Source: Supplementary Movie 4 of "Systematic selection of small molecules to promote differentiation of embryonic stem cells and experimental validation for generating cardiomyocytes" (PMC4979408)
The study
The authors use gene expression matching and predicted protein targets to choose small molecules, then test four (butyrate, famotidine, prilocaine, bethanechol) on the cardiac differentiation of mouse embryonic stem cells (line RB20, C57BL/6). Cells form embryoid bodies (EBs) in hanging drops (800 cells per drop, 2 days), stay in suspension to day 7, and are then plated on gelatin-coated 12-well plates until about day 13-15.

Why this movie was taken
It is one of four movies cited for the qualitative comparison of plated EBs, compound-treated (day 2 to 7) against controls (untreated, or DMSO for famotidine). The caption and frames do not say which compound or control this one shows. It is a single panel that appears to be transmitted light, with no fluorescent marker, so colour reports nothing specific. Black side bars are not part of the image. No clock or scale bar is printed; frame interval, exact day and magnification are not stated. Many of the 300 frames are repeats.

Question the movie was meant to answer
Does anything in the plated EB culture move or change shape, and if so where, how much and how regularly?

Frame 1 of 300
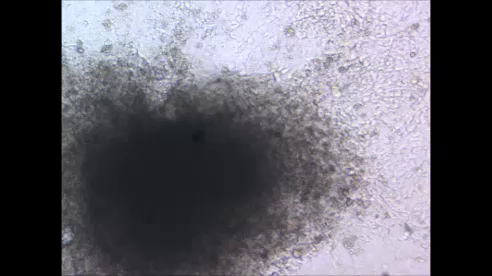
The embryoid body has attached to gelatin and spread into a layered culture: a core many cells thick, which blocks the transmitted light, a multilayered fringe, and a thin outgrowth of flattened cells migrating onto the plastic. In the outgrowth, cells pack into a nearly continuous sheet on one flank, with some elongated and aligned, while other stretches are sparsely covered. A few rounded, dark cells on top are probably dying or loosely attached.

Embryoid bodies form derivatives of all three germ layers. In other mouse ES cultures, mesoderm yields cardiomyocytes around days 7 to 10, often in patches in or beside the core. Such cells fire spontaneously: membrane depolarisation opens L-type calcium channels, the sarcoplasmic reticulum releases more calcium, and sarcomeres shorten. Gap junctions spread the excitation, so a patch contracts together and tugs on passive neighbours through adhesions and matrix.

The movie tests whether this culture contains such a patch, since rhythmic, local, reversible displacement would be the functional sign of cardiac differentiation; the treatment is not stated. A single frame cannot show beating, and without a marker, cell shape cannot identify cardiomyocytes. For now the culture looks well attached and spread, and its contractile state is unknown. The translucent fringe should reveal motion best, because the core hides its interior.

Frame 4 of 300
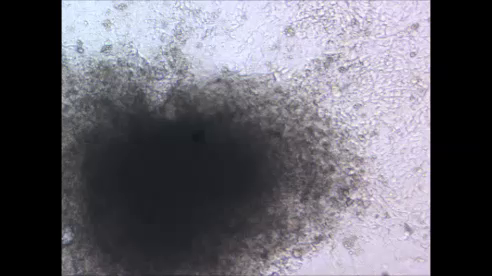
The embryoid body shows no contraction over these three frames. Cells in the fringe and in the outgrowth beside it keep the same shapes and spacing, including the bright rounded cell and the aligned cells at the sheet's edge, and the core's outline does not shift.

This stillness does not rule out cardiomyocytes. A spontaneously beating patch spends part of each cycle relaxed, while its pacemaker-like cells drift slowly back toward threshold and calcium is held in the sarcoplasmic reticulum, so a short sample can fall between beats. A patch deep in the core could also shorten without visibly pulling on the fringe, or the culture may contain no contractile cells. Since many frames are repeats, the real time sampled may be close to zero, too little for crawling cells to move visibly either. For now this serves as a resting baseline for judging later displacement.

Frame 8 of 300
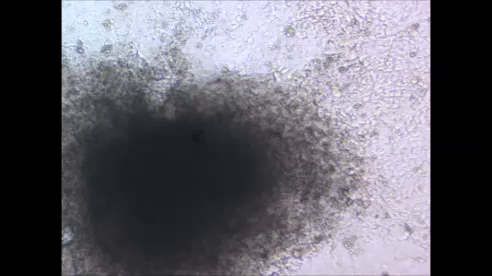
A patch of the multilayered fringe contracts here, on the flank away from the dense outgrowth sheet. Between frames 6 and 8 the tissue around it converges on the patch: cells at its outer edge move inward, those beside it move in from both sides, including the pale notch and the thin bright process, and those on the core side move slightly outward. The inner part also darkens slightly. The fringe facing the outgrowth sheet and the sheet itself do not move.

Such a sudden local change is too abrupt for crawling, and drift of the dish would have moved everything one way. Convergence from all sides places the shortening cells within the patch and makes the rest of the core an unlikely source. Cardiomyocytes here have probably depolarised together, and the calcium they released is driving sarcomere shortening, which gathers the layered cells and drags passive neighbours through adhesions and matrix.

The displacement is small, under a tenth of a rounded cell's width, and one inward pull is not yet a beat. A return to the earlier arrangement, then a repeat in the same patch, would establish one.

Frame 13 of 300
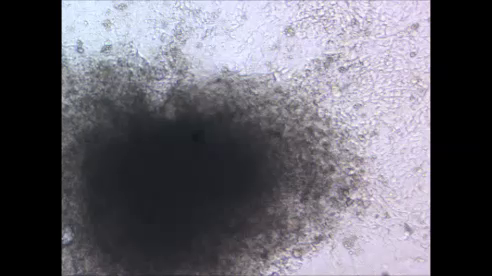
The fringe patch that contracted at frame 8 relaxes. By frame 11 its layered cells have already recovered about two thirds of their displacement, and by frame 13 they are back where they were before the contraction and transmit a little more light. The pale notch and the thin bright process return with them, while the rounded cells on the plastic barely move and the opposite flank stays still, so dish drift is excluded.

In cardiomyocytes, relaxation follows as SERCA returns calcium to the sarcoplasmic reticulum and the sodium-calcium exchanger exports some. Cross-bridges then detach, and stretched matrix and neighbouring cells pull the tissue back, which fits a return to the same place.

One complete, local out-and-back movement now strongly favours a contraction over crawling or drift. It says nothing yet about rhythm, and without a marker the cell type remains an inference.

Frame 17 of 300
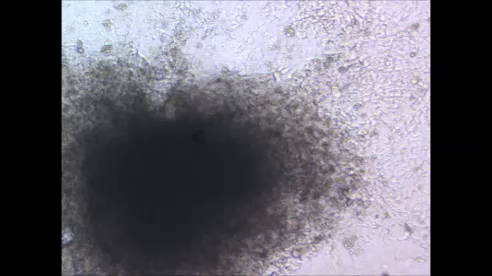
A second region contracts: the fringe facing the outgrowth sheet, on the opposite side of the embryoid body from the first patch. Between frames 15 and 17 its layered cells move toward the core, most strongly along its lower stretch and less so farther round. A slight shift already appears in the middle stretch at frame 15. The spread cells of the outgrowth beyond it do not follow, so they are anchored too firmly, or lie too far away, to be tugged.

The first patch, beside the pale notch, stays relaxed throughout. The new movement is therefore not one pull felt on both flanks at once, but a separate contraction about nine frames after the first. Cardiomyocytes at or just inside this edge of the core have probably depolarised, either from their own pacemaker activity or because excitation reached them late from the first patch. Fringe on the far side of the notch shifts slightly toward the new focus, as passive tissue pulled from a distance would.

The movement is again under a tenth of a rounded cell's width. Its return has not yet been seen, and one event cannot show whether the two regions are coupled.

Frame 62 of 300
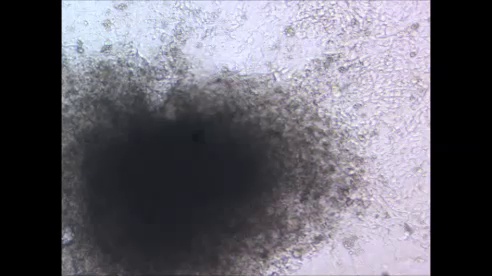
The embryoid body now clearly beats, from two places. The patch beside the notch contracts again at frame 35 and at frame 51, each time gathering its layered cells and relaxing within about five frames. The fringe facing the outgrowth sheet relaxes by frame 22 from its earlier contraction and contracts once more at frame 58, returning by frame 62. Neither pulls the other's tissue appreciably, and the outgrowth sheet stays still.

Crawling or drift would not repeatedly return tissue to its starting arrangement. Cardiomyocytes with pacemaker-like activity probably depolarise and shorten together in each region, then relax as calcium is cleared and stretched matrix recoils.

The patch beside the notch beats more often, with intervals of 27 and 16 frames against 41 for the opposite flank. Each contraction of the opposite flank follows one of the patch by seven to nine frames. That delay could be slow conduction between them, but two examples could also be chance. At frame 62 both regions are at rest.

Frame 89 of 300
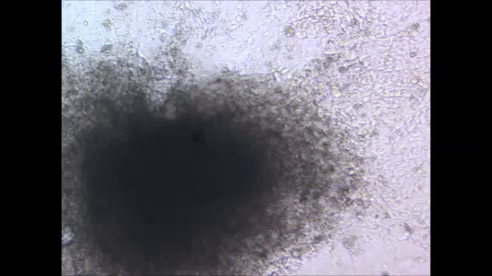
Both foci keep beating, the patch beside the notch twice as often as the opposite flank. The patch contracts at frames 67 and 83, each time relaxing within about four frames. At frame 89 it is at rest, and the tissue now pulled toward the core is the fringe facing the outgrowth sheet, 31 frames after its previous contraction.

The patch's last three intervals are all 16 frames, so a regular pacemaker probably sits in or close to it: its cells drift slowly to threshold, fire together and reset. The opposite flank has again contracted a few frames after a patch beat, here six, and skipped the beat between.

One reading is that excitation travels from the patch through the embryoid body and only every second wave gets through, because poorly coupled or still refractory tissue blocks the others. Another is that the flank has its own slower pacemaker, near half the rate by entrainment or coincidence. No new region is recruited, and the outgrowth sheet remains passive.

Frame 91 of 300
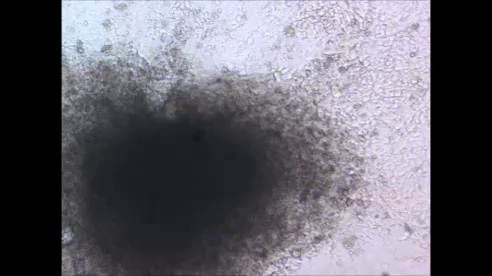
The fringe facing the outgrowth sheet stays contracted over these two frames. Its layered cells hold the displacement toward the core that they reached at frame 89, so cardiomyocytes there are probably still shortened, before calcium clearance lets them relax. Two frames may also sample almost no real time.

The patch beside the notch remains relaxed, which confirms that the two regions shorten at different moments. The cells of the outgrowth sheet keep their positions and spacing, so the pull fades within the fringe and does not reach them visibly.

Fine texture sharpens everywhere at once here; this is a video-compression refresh and not tissue movement.

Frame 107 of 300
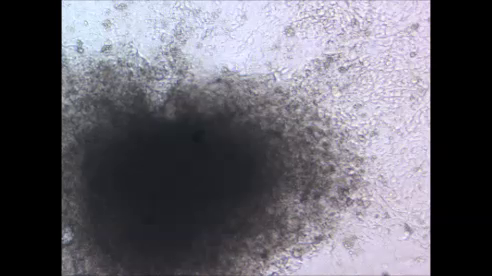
The fringe facing the outgrowth sheet relaxes, and the patch beside the notch then beats once. The flank's layered cells have recovered more than half of their displacement by frame 92 and are back at rest by about frame 94, as expected when calcium is cleared and stretched matrix recoils. The patch contracts at frame 98, 15 frames after its previous beat, and is at rest again by frame 103.

This patch beat is not followed by a contraction of the opposite flank, which stays still through frame 107. The alternation seen before therefore continues: the flank skips the patch beat that comes soon after its own contraction. Tissue still refractory from that contraction would behave this way, although an independent slower pacemaker could too.

The patch's displacement here looks smaller than usual, but a short contraction sampled by few distinct images can easily miss its peak. The outgrowth sheet shows no movement.

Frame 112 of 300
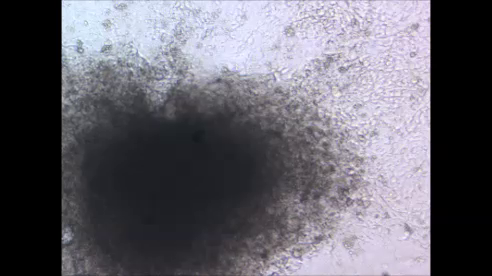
Both contractile regions are at rest over this interval. Cells of the patch beside the notch and of the fringe facing the outgrowth sheet keep their positions, and so do the dark cells at the edge of the dense zone, the bright cell near them and the long thin process on the plastic.

The patch last beat at frame 98, and its recent intervals have been 15 to 16 frames, so this stillness falls within the expected pause. Calcium is probably back in the sarcoplasmic reticulum, and pacemaker-like cells are drifting toward threshold. The opposite flank has not contracted since frame 89 and has usually waited about twice as long. The pause is therefore part of the rhythm and no sign of failing activity.

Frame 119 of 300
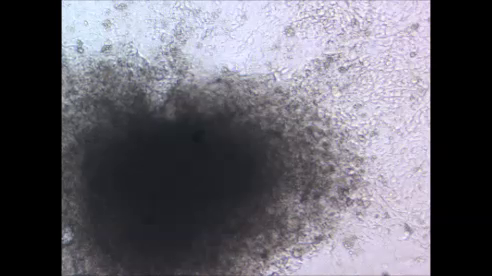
The patch beside the notch beats again. Its layered cells are drawn together at frame 114, 16 frames after the previous beat, have mostly recovered by frame 116 and are at rest by frame 119. The notch and the thin bright process move with them, the two dark clumps on the plastic are tugged only slightly, and the outgrowth sheet stays still, so the force fades within a short distance of the patch.

Cardiomyocytes in the patch have probably shortened on a calcium release and relaxed as it was cleared, with matrix and passive neighbours pulling the layers back. The fringe facing the outgrowth sheet has not contracted by frame 119, apart from a very slight shift in its middle stretch. If the alternation holds, this patch beat is one that the flank should follow after a delay.

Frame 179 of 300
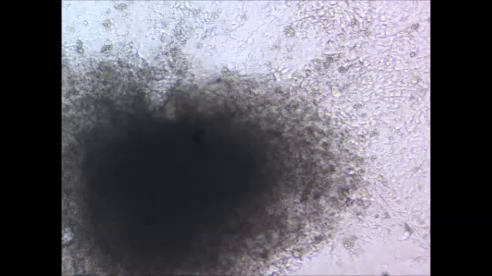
Both foci beat through this interval in a two-to-one pattern. The fringe facing the outgrowth sheet contracts at frames 121 and 152, and the patch beside the notch at frames 128, 143, 164 and 179, where it is still contracted. Each flank contraction comes seven to nine frames after a patch beat (the first after the beat at frame 114), and exactly two patch beats separate one flank contraction from the next.

This repeated order favours coupling. Excitation may spread from the patch through poorly connected tissue, arriving late and failing every second time, or patch beats may entrain a slower pacemaker in the flank. In human stem-cell-derived cardiomyocytes, repeated stimuli can lock a spontaneous rhythm at simple ratios (PMC12900431). Two independent pacemakers close to a two-to-one ratio are less likely but possible.

The patch's intervals are 14, 15, 21 and 15 frames, so one is clearly longer. The beat at frame 143 is weak in these images, probably because its peak fell between distinct images, although a truly smaller contraction cannot be excluded. The outgrowth sheet remains passive.

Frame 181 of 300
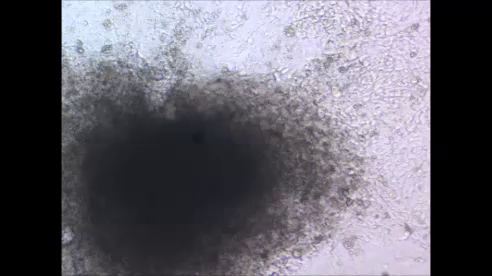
The patch beside the notch stays contracted over these two frames. Its layered cells, the notch and the thin bright process hold almost the full displacement they reached at frame 179, so its cardiomyocytes are probably still shortened. The fringe facing the outgrowth sheet is at rest, with the bright cell near it, the dark rounded cells and a ring-shaped cell at the edge of the dense zone keeping their spacing.

Fine detail sharpens across the culture at once, as it did exactly 90 frames earlier. That is a periodic compression refresh, and the contraction, which is local and began before it, is separate.

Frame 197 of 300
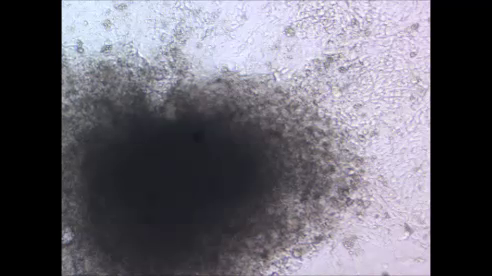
Three mechanical events follow one another here. The patch beside the notch relaxes by frame 184 from its beat at frame 179. The fringe facing the outgrowth sheet then contracts toward the core at frame 186 and has largely recovered by frame 188. The patch beats again at frame 195, 16 frames after its previous beat, and is back at rest at frame 197.

The flank contraction comes seven frames after a patch beat and 34 frames after its own last one, so the two-to-one order persists. A slow or fragile path between the two groups of cardiomyocytes would explain the delay. In cultured networks, a fibroblast placed between cardiomyocytes slows conduction (PMC3123623), and non-muscle cells probably separate the foci here too.

Fringe on the far side of the notch is pulled toward the patch when the patch contracts, and the other way when the flank contracts, so this intervening tissue is at least mechanically linked to both. The outgrowth sheet does not move.

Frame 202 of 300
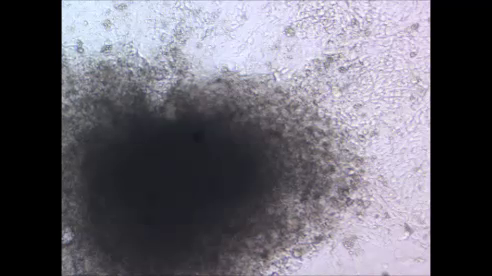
Both contractile regions rest over these five frames. In the fringe facing the outgrowth sheet, the ring-shaped cells at its edge, the triangular cell farther out on the plastic and the thin aligned processes between them keep their shapes and spacing, and the patch beside the notch stays in its relaxed arrangement.

The patch beat at frame 195, so with an interval near 16 frames its cells should now be between depolarisations. The opposite flank contracted at frame 186 and did not follow the patch beat at frame 195, as it has skipped every second patch beat before. This stillness is diastole in both regions, and shows that relaxation is complete well before the next beat is due.

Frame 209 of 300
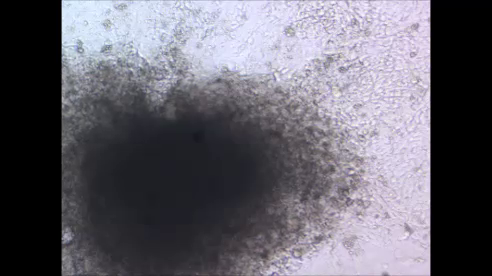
Both contractile regions remain at rest. The patch beside the notch keeps its relaxed arrangement between frames 202 and 209, as do the pale tissue at the inner tip of the notch, the thin bright process and the two dark clumps on the plastic. The fringe facing the outgrowth sheet is equally still.

Fourteen frames have passed since the patch's beat at frame 195, slightly less than its usual interval, so pacemaker-like cells there are probably close to threshold. The faint changes in fine texture move no tissue and fit compression. The long rest compared with the brief contractions means that each beat occupies only a minor part of the cycle, leaving time for calcium to be cleared and for matrix to recoil fully.

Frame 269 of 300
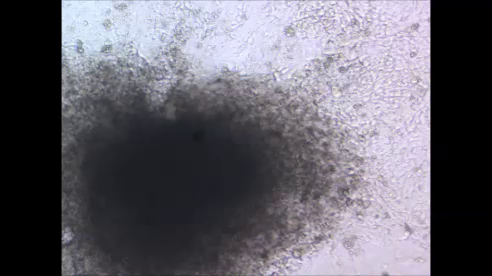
Both foci keep beating across this longer interval, and the embryoid body is at rest in its last frame. The patch beside the notch contracts at frames 211, 227, 240 and 256, and the fringe facing the outgrowth sheet at frames 218 and 249, each flank contraction seven to nine frames after a patch beat. The patch's intervals are 13 to 16 frames and the flank's 31 to 32, so the two-to-one order holds throughout.

A regular driver in or near the patch, with every second excitation reaching the opposite flank, explains this most simply. Entrainment of a slower pacemaker in the flank would look the same, because motion does not show where excitation starts.

Each contraction moves tissue by less than a tenth of a rounded cell's width, and matrix and neighbours restore it almost completely. In other mouse ES cultures, young cardiomyocytes have short, incompletely organised myofibrils (PMC4927095), so weak force is plausible. The outgrowth neither advances nor rearranges, as expected if little real time passes.

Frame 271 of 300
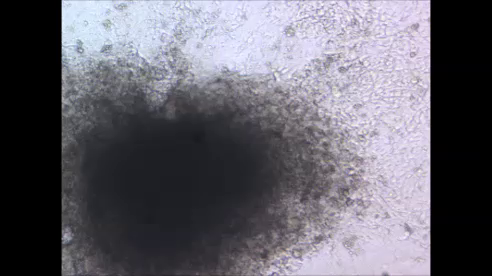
The embryoid body rests between beats over these two frames. Cells of the patch beside the notch, its pale inner tip and the fringe facing the outgrowth sheet keep their positions, as do the bright cell near that fringe and the aligned cells of the sheet.

The patch last beat at frame 256 and is now about 15 frames into a cycle that usually lasts 15 to 16, so its pacemaker-like cells are probably near threshold. The opposite flank, which contracted at frame 249, is also relaxed.

Detail sharpens across the culture exactly 90 frames after frame 181. This regular refresh belongs to the video compression, and its 90-frame spacing matches neither focus's rhythm.

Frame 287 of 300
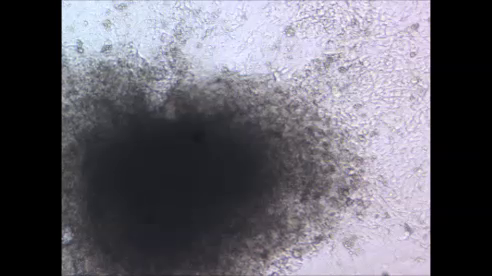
The embryoid body beats three times here. The patch beside the notch contracts at frame 272 and relaxes by about frame 274. The fringe facing the outgrowth sheet moves toward the core at frame 276 and has mostly returned by frame 281. The patch then contracts again, and at frame 287 its layered cells, the notch and the thin bright process are displaced once more.

The patch intervals are 16 and 15 frames, so its pacemaker-like rhythm is steady. The flank again follows a patch beat, here by about four frames, the shortest delay so far, and 27 frames after its own last contraction. Distinct images are about two frames apart, so timing error accounts for part of this variation, but conduction or entrainment between the two groups of cardiomyocytes may also vary.

Displacements at frames 276 and 287 look smaller than usual, and may simply have been caught away from their peaks. The outgrowth sheet stays passive.

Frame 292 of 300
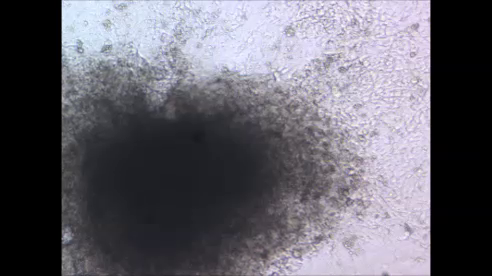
The patch beside the notch relaxes from the beat seen at frame 287. Its layered cells are almost back in place by frame 290 and fully at rest by frame 292. The notch and the thin bright process return with them, while the outgrowth sheet and the fringe facing it do not move.

The change is thus the end of a contraction: cytosolic calcium is probably being cleared, cross-bridges are detaching, and stretched matrix and anchored neighbours are pulling the layers back. The opposite flank remains relaxed and does not follow this patch beat by frame 292, which agrees with its habit of skipping every second one.

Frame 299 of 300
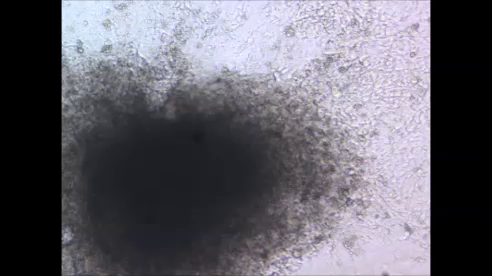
The embryoid body ends the movie at rest between beats. From frame 292 to 299 the patch beside the notch, the pale inner tip, the thin bright process and the fringe facing the outgrowth sheet all keep their positions. The patch's last beat was at frame 287, so another would not yet be due, and the opposite flank has skipped that beat.

Across the movie, two regions beat. The patch contracted 18 times, usually every 15 to 16 frames, and the opposite flank 9 times, usually every 31 to 32 frames and always a few frames after a patch beat. Cardiomyocytes are the likely source in both, since no other embryoid-body derivative is expected to give such brief, local, rhythmic and fully reversible shortening, though no marker confirms it.

The outgrowth sheet stayed still and the core's interior remained hidden, so further contracting cells there cannot be excluded. With the treatment unstated, none of this can be credited to a compound.

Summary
The embryoid body has spread into an opaque core, a multilayered fringe and a flattened outgrowth, and it beats from two places. The fringe patch beside the notch contracts 18 times, near frames 8, 35, 51, 67, 83, 98, 114, 128, 143, 164, 179, 195, 211, 227, 240, 256, 272 and 287. The fringe facing the outgrowth sheet, on the opposite side, contracts 9 times, near frames 17, 58, 89, 121, 152, 186, 218, 249 and 276. Each contraction lasts about 2 to 5 frames and the tissue then returns to its place. Cardiomyocytes most likely depolarise together in each region; calcium drives shortening, and calcium clearance plus elastic recoil restores the layers.

The two regions never peak together. Every flank contraction follows a patch beat by about 4 to 9 frames, and exactly two patch beats lie between one flank contraction and the next. The spread outgrowth sheet does not move with either and does not visibly advance or rearrange.

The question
Yes: two separate regions of the fringe move, regularly and reversibly. Displacement is small, under a tenth of a rounded cell's width. At the patch, tissue converges from all sides, including the notch and the thin process; on the opposite flank it moves toward the core. Patch beats are mostly 15 to 16 frames apart (13 to 16), with two longer intervals of 27 (frames 8 to 35) and 21 (143 to 164). Flank beats are mostly 31 to 32 apart (27 to 34), with one of 41 (17 to 58). Real-time rate is unknown, and distinct images about two frames apart limit timing and can miss a peak. The core's interior is hidden, no marker identifies the cells, and no treatment effect can be inferred.

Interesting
1. The flank beats once for every two patch beats, always after a delay. This fits slow conduction from the patch with every second wave blocked, or a slower flank pacemaker entrained by the patch; two independent pacemakers near this ratio are less likely. In human stem-cell-derived cardiomyocytes, periodic stimulation can lock a rhythm at simple ratios (PMC12900431), and fibroblasts between cardiomyocytes slow conduction (PMC3123623). I am confident of the order, unsure of the cause. Calcium imaging of the whole body, then a gap-junction blocker or a cut between the foci, would decide: independent pacemakers should keep their rates, whereas a conducted flank should stop or lose its timing.

2. The long intervals are shared. The patch's 27-frame interval falls within the flank's 41-frame one, and each is about 10 frames longer than usual; the patch's 21-frame interval overlaps a flank interval that is only slightly long (34). A common pacemaker that paused would do this, but so would a brief stall or gap in the recording. Timestamped recordings with multielectrode arrays would separate these.

3. The patch pulls tissue inward from every side, even from the core side, so its shortening cells probably lie within the visible fringe. The flank's source could be at the core's edge or hidden inside it. Fringe between the two is drawn one way by the patch and the other way by the flank, so it is mechanically linked to both. Troponin T and connexin 43 staining of the same culture would locate active cells and the path between them; blebbistatin should stop the motion while calcium transients continue, although it also alters calcium buffering (PMC13481002).

